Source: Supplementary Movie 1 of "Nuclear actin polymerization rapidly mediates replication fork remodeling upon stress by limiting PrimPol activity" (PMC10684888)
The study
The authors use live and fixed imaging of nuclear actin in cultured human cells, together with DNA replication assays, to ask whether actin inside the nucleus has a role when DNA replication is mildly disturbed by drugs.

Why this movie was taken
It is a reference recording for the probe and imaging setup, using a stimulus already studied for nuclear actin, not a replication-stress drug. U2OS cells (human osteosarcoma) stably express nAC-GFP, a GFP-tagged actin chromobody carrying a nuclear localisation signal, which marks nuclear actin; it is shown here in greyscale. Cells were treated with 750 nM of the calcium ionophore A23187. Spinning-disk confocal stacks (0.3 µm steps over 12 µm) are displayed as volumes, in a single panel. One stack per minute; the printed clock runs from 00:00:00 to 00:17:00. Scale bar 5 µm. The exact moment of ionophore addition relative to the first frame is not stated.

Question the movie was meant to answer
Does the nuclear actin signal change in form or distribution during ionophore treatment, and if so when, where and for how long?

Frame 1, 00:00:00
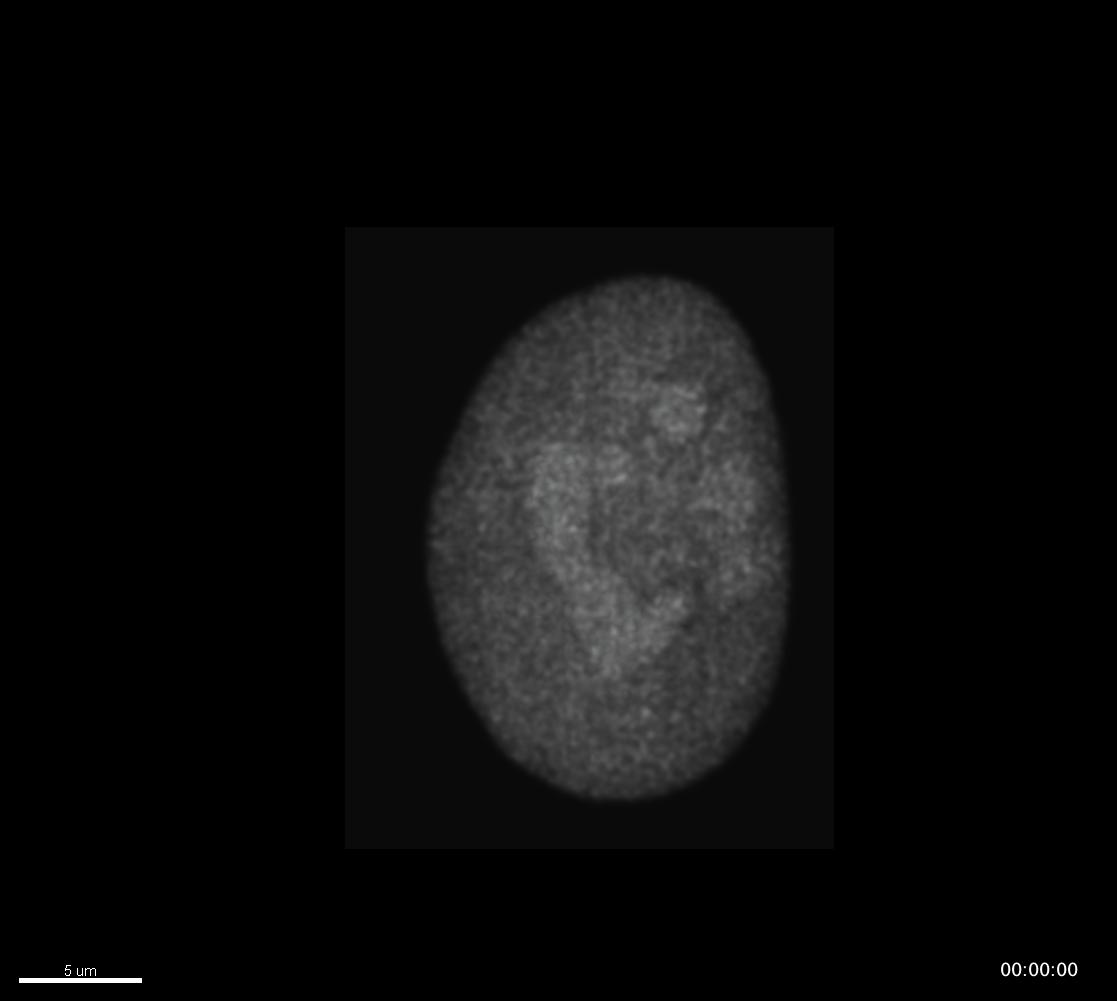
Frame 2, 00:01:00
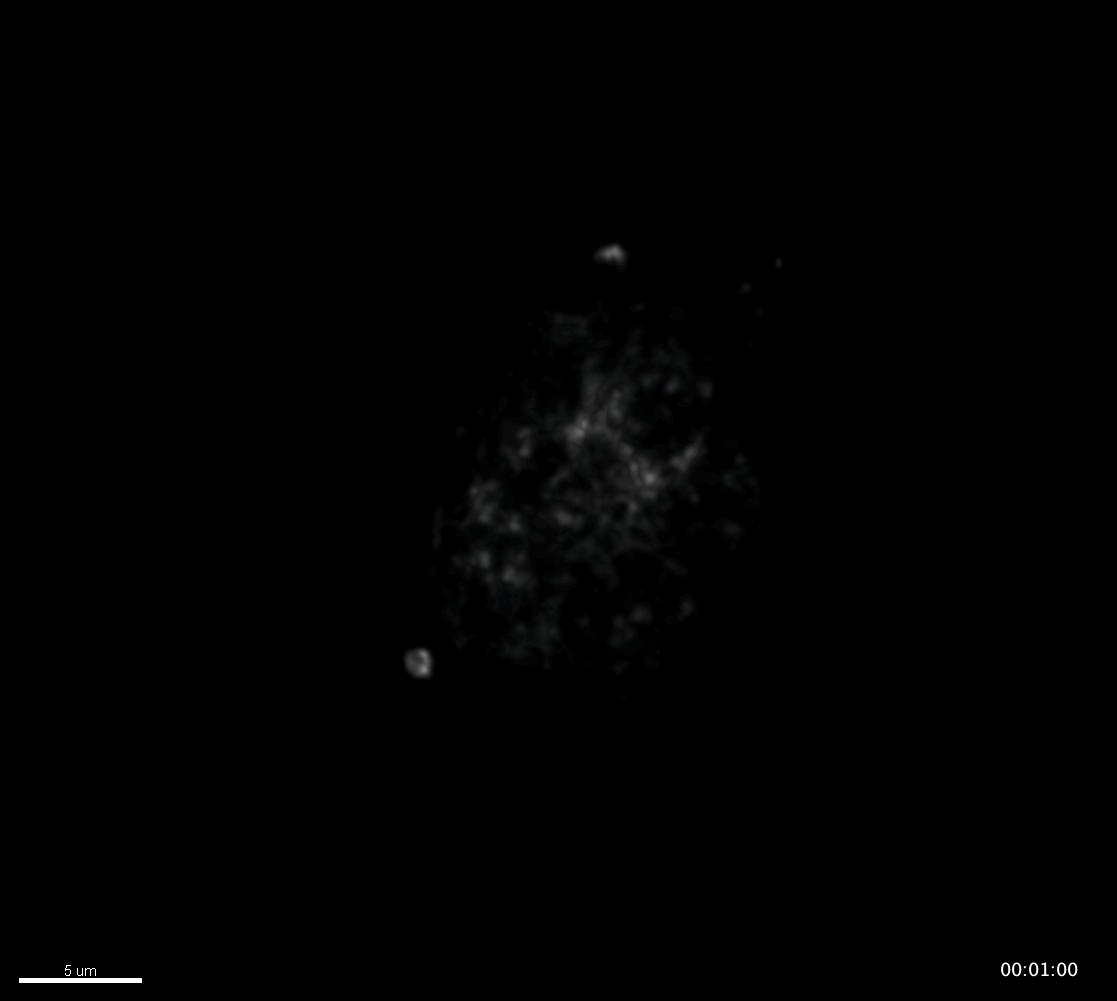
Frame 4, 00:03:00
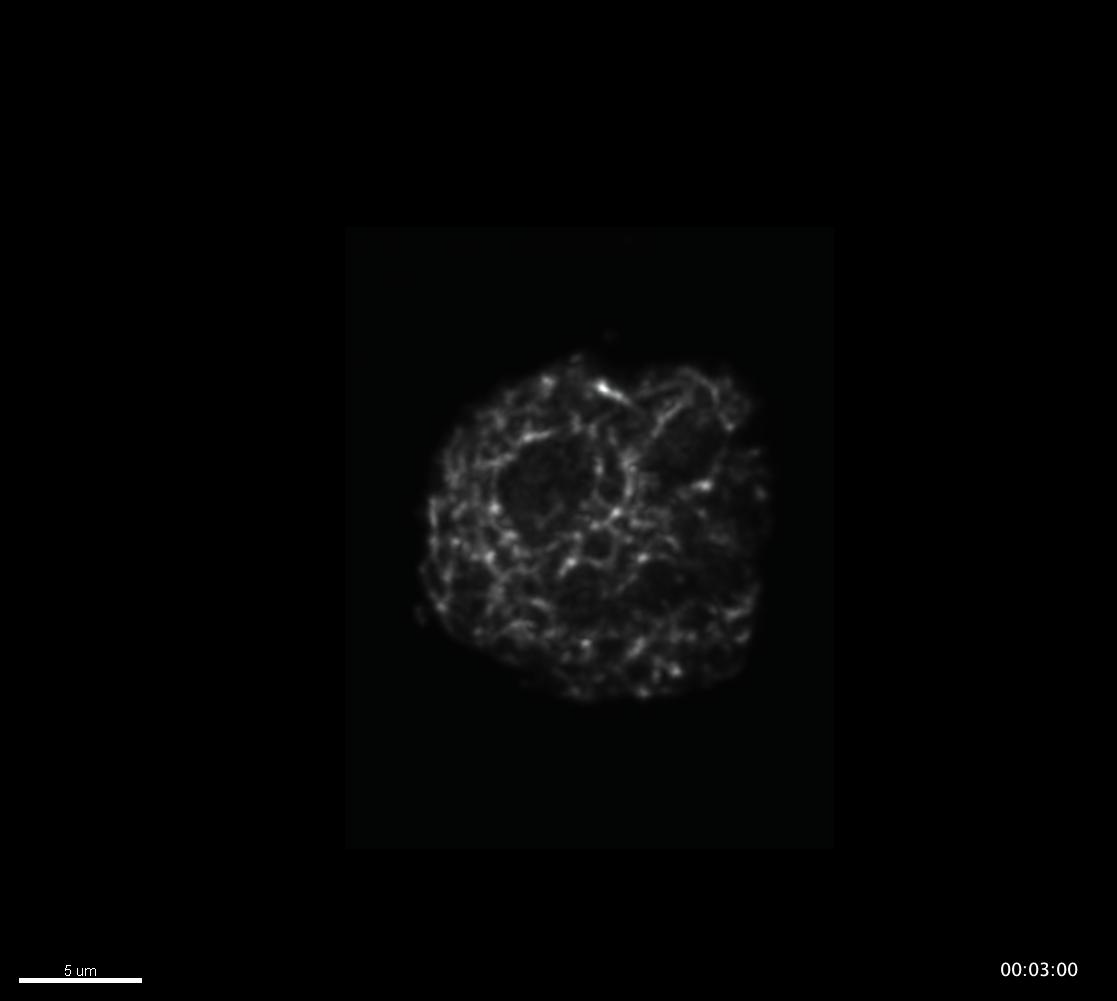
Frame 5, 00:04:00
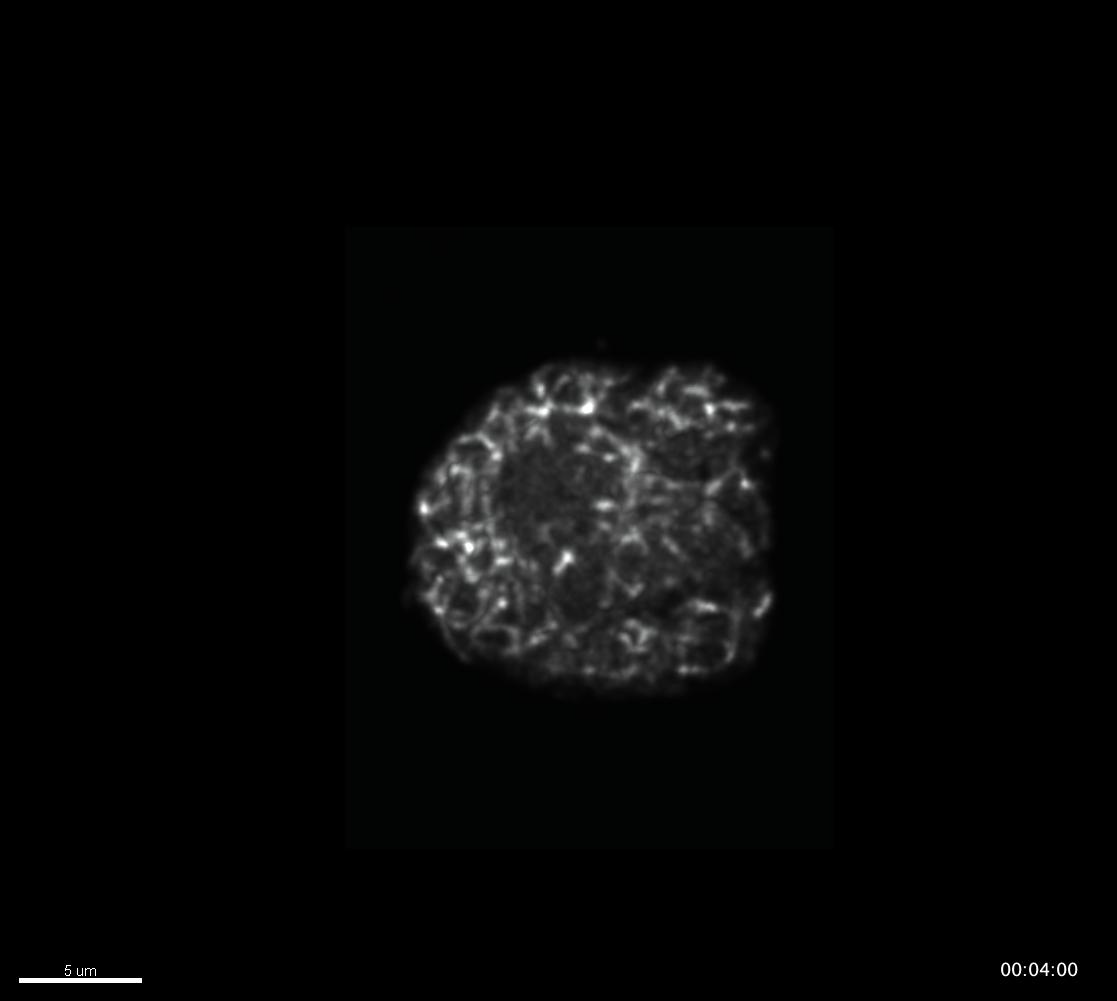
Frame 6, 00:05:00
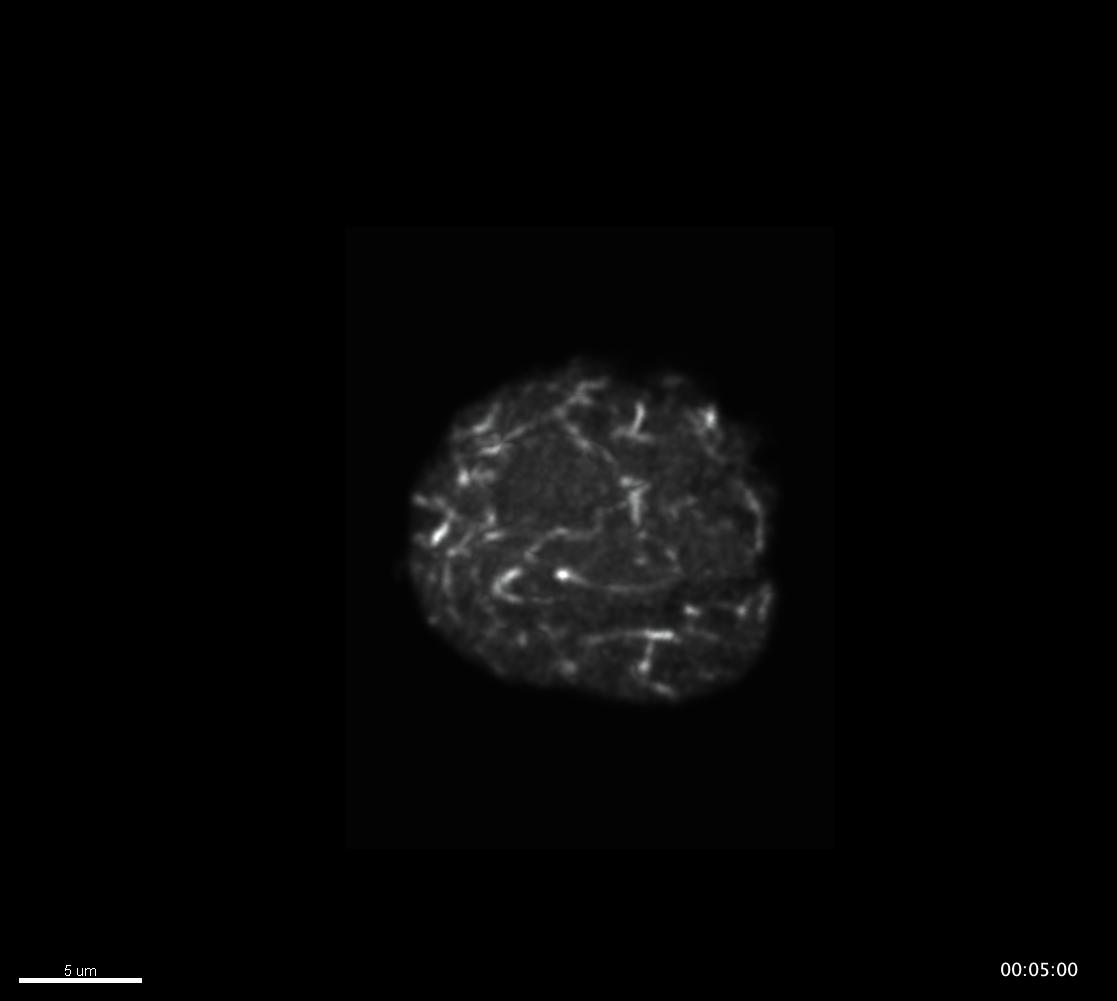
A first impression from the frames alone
The nucleus shortens almost only along its long axis, one end apparently before the other, and re-expands without regaining its shape. Seen: the nucleus starts about 21 µm long and 15 µm wide. By frames 3-4 it is about 14 µm long while its width is nearly unchanged. The end lower in the field seems to retract most between frames 1 and 2, and the opposite end mainly between frames 2 and 3. By frame 17 length and width are both about 15 µm, so the nucleus regrows without becoming elongated again. Established: many adherent nuclei are held elongated by actin cables and adhesion, and calcium-activated INF2 reorganises cytoplasmic actin in other cells. Inference: uniaxial shortening fits release of tension along the long axis, perhaps by loss of stress fibres or detachment of one cell end after the other, better than isotropic shrinkage by water loss or an internal contractile network. It starts with, or before, the clear filament network, so nuclear filaments could be partly a consequence of lost nuclear tension and not only of calcium. Caveat: at frame 2 the haze is hidden by the display range, so the order of end retraction is less secure than the overall axis dependence.

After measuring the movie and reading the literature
Calcium drug: nucleus shortens along one axis
In the one cell filmed, within about three minutes on the movie clock of treatment with a calcium-raising drug, an elongated nucleus appears a third shorter but almost as wide as before, becomes round and creased, and does not lengthen again; the cause is untested, but the whole cell pulling in is the likeliest.

What could not be tested comes first: no cell edge, vehicle control, calibrated height or substrate mark is available, and only one ionophore-treated nucleus was filmed. The two other movies have no ionophore, so repetition is untested.

In that one nucleus the shape change is real in projection. It is 21.6 by 15.2 µm in frame 1 and 14.5 by 14.6 µm in frame 4: 33% shorter, 4% narrower, across four display levels. Calipers at twelve angles agree, with 68-70% of the starting size left near the long axis and 93-97% near the short axis. It grows to 15.7 by 16.4 µm by frame 17 without becoming elongated again, and folds persist.

A second mark supports this. Two bright bodies outside the nucleus draw together between frames 2 and 4, from 410 to 279 pixels along the long axis, while their cross-axis spacing stays at 184-190. A third body is ambiguous. Control nuclei measured the same way show no such loss: two grow, one fluctuates by about 11% in length.

Several measurements count against a simple reading. Width is 12% low in frame 3. From frame 10 the upper and upper-right margins fade to about half the interior brightness, which points to tilt or lifting late on. Frames 1 and 2 correlate at only 0.35, with no landmark joining them. The claim that one end retracts first is not secure: frame 2 is cut to black, the nucleus shifts as a whole, and clipping hides the lower end preferentially.

The likeliest cause, inferred, is that the cell draws in along its long axis and carries a compliant nucleus with it. Retracting cell boundaries are known to round nuclei, which store surplus envelope as folds, and calcium can raise a contraction marker within minutes. Passive tension release is less favoured: elongated nuclei did not relax when their cell was removed, and stress fibres largely resist calcium actin reset. Tilt is the main rival; alone it would need about 16 µm of height in a 12 µm stack.

That lost nuclear tension drives the filaments is disfavoured: in mouse fibroblasts the calcium response survives disruption of the nucleus-cytoskeleton link and follows the calcium rise.

The source paper describes only actin structures and shows one panel of the already shortened nucleus; Fig. 1 has no ionophore. The nearest known work is PMC8730821. What is left is one coincidence in one cell: the reference stimulus for nuclear actin may also deform the nucleus.

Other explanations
1. Tilt or lifting of one end, reducing projected length: about 22% as the main cause, and likely a contributor. FOR: north and north-east margins fade from frame 10 on; tilt would also bring the two bodies together on one axis. AGAINST: a rigid tilt from 21.6 to 14.5 µm needs about 48 degrees and about 16 µm of height in a 12 µm stack; north and north-east margins are not dim in frames 4-6 (0.93-1.65, though raised by filaments), when length is already lost; rigid tilt makes no folds.
2. Isotropic water loss or an even internal contractile network: about 5% as the main cause. AGAINST: caliper ratios differ by direction (0.68 against 0.97). Added volume loss cannot be excluded.
3. Display range or probe redistribution making a false edge: about 3%. Frames 2-3 are affected; frames 4-17 hold across levels.
4. Focus or z clipping of a cap: about 5%. AGAINST: a symmetric cap should lose both axes together.
5. Frame 1 is a different stage, focus or cell, or an unstated gap follows: about 7%. FOR: lowest frame correlation (0.35), changed nucleolar contrast. AGAINST: same crop box, clock and position. This would remove the 33% nuclear figure but not the convergence of the two bodies in frames 2-4.

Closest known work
Nearest: PMC8730821 (passages read): nuclei follow cell-boundary motion, trypsin rounding comes from retracting boundaries, shapes are irreversible, surplus lamina wrinkles. Left as new: only that this outcome coincides with the ionophore nuclear-actin response in one U2OS cell.
PMC10308086 (passages read): folds in nuclei of rounded cells; no calcium.
PMC6872576 and PMC11549082, passages read: same ionophore and probe in NIH3T3; transient nuclear actin, INF2- and SUN2-dependent, independent of the LINC complex; no nuclear shortening in the passages returned. Their movies were not seen and might show it.
PMC5140269 (passages read): calcium actin reset within 60 s; stress fibres much less affected; no nuclear shape result in the passages returned.
PMC9913253 (passages read): calcium raises a cortical-contraction marker in breast tumour cells; no nuclear axes.
PMC13254598 (opened): calcium-dependent nuclear actin with myosin; no match for the shape terms searched.

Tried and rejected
Otsu and half-median outlines in frames 2-3 (follow filaments, not the nucleus), replaced by low fixed levels with blobs masked. Integrated intensity as a volume measure (display scaling changes). End order (lost to clipping and translation). Matching nucleoli between frames 1 and 4 (contrast reverses). More extranuclear marks in frames 2-5: one ambiguous third body, no usable fixed mark, no visible cell edge. Four searches for ionophore-induced nuclear shrinkage or calcium-linked nuclear shape change found no direct report.

